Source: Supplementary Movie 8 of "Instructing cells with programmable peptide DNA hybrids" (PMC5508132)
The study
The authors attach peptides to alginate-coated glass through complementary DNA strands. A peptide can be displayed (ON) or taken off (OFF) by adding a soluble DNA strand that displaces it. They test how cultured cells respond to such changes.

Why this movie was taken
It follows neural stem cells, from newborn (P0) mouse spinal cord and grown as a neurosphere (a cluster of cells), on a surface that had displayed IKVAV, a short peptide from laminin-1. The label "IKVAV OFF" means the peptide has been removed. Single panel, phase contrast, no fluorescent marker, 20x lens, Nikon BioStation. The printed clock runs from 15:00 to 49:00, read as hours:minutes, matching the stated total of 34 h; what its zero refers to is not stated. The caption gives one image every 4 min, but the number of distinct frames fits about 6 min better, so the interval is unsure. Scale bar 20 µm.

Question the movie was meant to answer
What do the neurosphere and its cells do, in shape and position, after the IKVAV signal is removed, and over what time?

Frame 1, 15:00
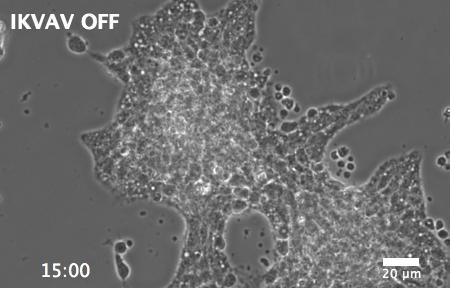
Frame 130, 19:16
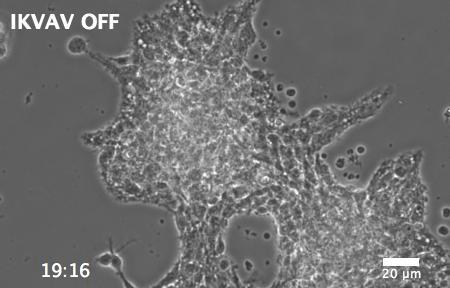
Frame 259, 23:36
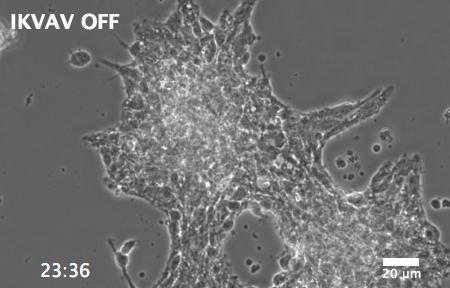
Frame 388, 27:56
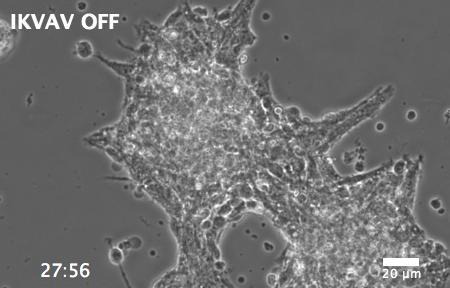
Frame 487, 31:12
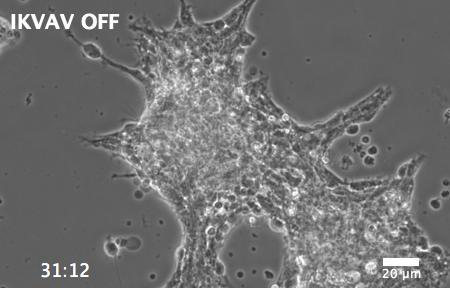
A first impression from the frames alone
Attachments weaken from the base outward: tips stay put for up to 34 h while the cell links behind them thin and fade. The arm and peak tips stay close to their 15:00 positions while the sheet behind them narrows to cords and then, at the peak, to faint suspended strands by 47:40-49:00. The upper-left cluster also keeps its tip once it is distinct near 31:12. If all grip came from the displayed peptide, distal tips should let go as the ligand is lost. Here the weakest element is often the cell-cell link to the core. Inference: the tips use another foothold (secreted laminin or fibronectin, adsorbed protein, residual peptide), or clusters at old corners have mature adhesions. Removing one ligand may then sort the colony into a compacting core and a few outposts that no longer depend on it.

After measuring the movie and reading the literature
Shrinking cell sheet leaves some anchored tips behind
In one neural stem cell colony pulling back after its adhesive peptide was removed, three of five outer cords stayed fixed at the tip and joined to the core, while two lost their outer hold first, so the cords are not shown to be the weak part.

What holds the tips cannot be tested from these files: there is no stain, flow, force or leftover-peptide image. What follows is about one colony and five cords picked by eye.

The first reader said that outer tips stay put after IKVAV is switched off while the links behind them thin, and concluded that attachment weakens from the base outward. The stage is steady after an early shift. Three of five tips hold to the end: the arm wanders about 5 um and ends where it began, and the peak and upper-left ends do much the same. Meanwhile tissue cover falls from 0.58 to 0.31 of the field and the top of the core retreats about 110 um. Thinning is clear at one held cord, the peak, which goes from 21-25 px to 7-9 px wide, still continuous. The upper-left cord stays thick. Some fading is probably the cord lifting out of focus.

The general rule fails in this colony. The left tip, held until 44:48, slid about 17 um and then sprang to the core just after 48:00. The top-right cord lost its outer part between 42:12 and 42:20 and collapsed inward, though its tip lay outside the field. None of the five was seen to break at its base.

The opposite rule is not shown either. About three cells separated from the sheet edge by 40:20 and stayed out. In Movie 10 a spike crept inward and then pulled in, leaving one rounded cell near the old tip, perhaps a break just behind a held cell. In Movie 9 groups and single cells hold outside the core; in Movie 11 single cells and strings do. Movies with IKVAV ON or laminin do not retreat.

The simplest account is a tense, cohesive sheet pulling off a poorly adhesive surface, pinned at uneven points. Quick recoil of both freed cords fits tension. Secreted laminin could pin the tips: the authors measured more laminin, but also less beta1-integrin, after OFF, in whole-culture blots. Leftover peptide and mature corner adhesions remain open.

The paper reports the regrouping, and its figures show residual spikes, outlying cells and an OFF area above the inner sphere, but in what I read it does not say which attachment fails. Single HeLa cells show both slipping and held fibre tips. This is a multicellular case of a known kind, of modest interest.

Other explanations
Causes of tip holding; not exclusive, so they do not sum to 1; none tested here.
1. Secreted laminin or adsorbed matrix (about 40%). For: laminin up after OFF; a few cells persist on alginate, DNA and scrambled surfaces. Against: adhesion there is poor, beta1-integrin falls, nothing localised to tips.
2. Residual peptide from incomplete displacement (about 35%). For: authors expect efficiency loss, though after several cycles. Against: they state displacement takes minutes, measured in the RGDS work; no image of leftover IKVAV.
3. Mature adhesions or geometry at old corners (about 35%). For: arm, peak and left corners are present at 15:00. Against: the left old corner let go.
4. Cells moving along cords and feeding the tips (about 25%). For: bodies shift along cords and the arm tip thickens late. Against: not tracked cell by cell.
5. Drift or splice artefact for held positions (under 3%): debris fixed to about 1 px. For the fading only, defocus is a likely part.

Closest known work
Nearest opened: PMC10165398 (passages): HeLa cells losing adhesion to Accutase leave retraction fibres whose tips slip, whereas tips stay in place in mitotic rounding. Same: adhesion loss, contraction, held versus slipping ends. Differs: single cells, enzyme, no cords. PMC5508132 (source, opened): same movie and regrouping, laminin and integrin blots; no held-tip account. PMC11285874 (abstract opening only): aggregate spreading on patterns. PMC5829305 (abstract only): IKVAV gels alone failed to support long-term adhesion of neural progenitors. Left as new: only the description that, in one colony after ligand removal, 3 of 5 cords stay tip-held and 2 of 5 lose the outer hold. Searches cover open titles and abstracts only.

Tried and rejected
Phase correlation for drift was unreliable; replaced by template matching. Rejected: stage drift; that all tips hold; that the peak cord is severed by 49:00. Withdrawn from my first draft: that Movie 10 repeats a tip let-go (the rounded cell left near the tip makes it ambiguous) and that both released cords were seen to fail at the tip (only the left was). Not done: tracking cells along cords, counting single outliers, width against time at every cord, tip measurement in Movie 9, drift correction in other movies. Movies 12 and 13 unopened because all five openings were used.

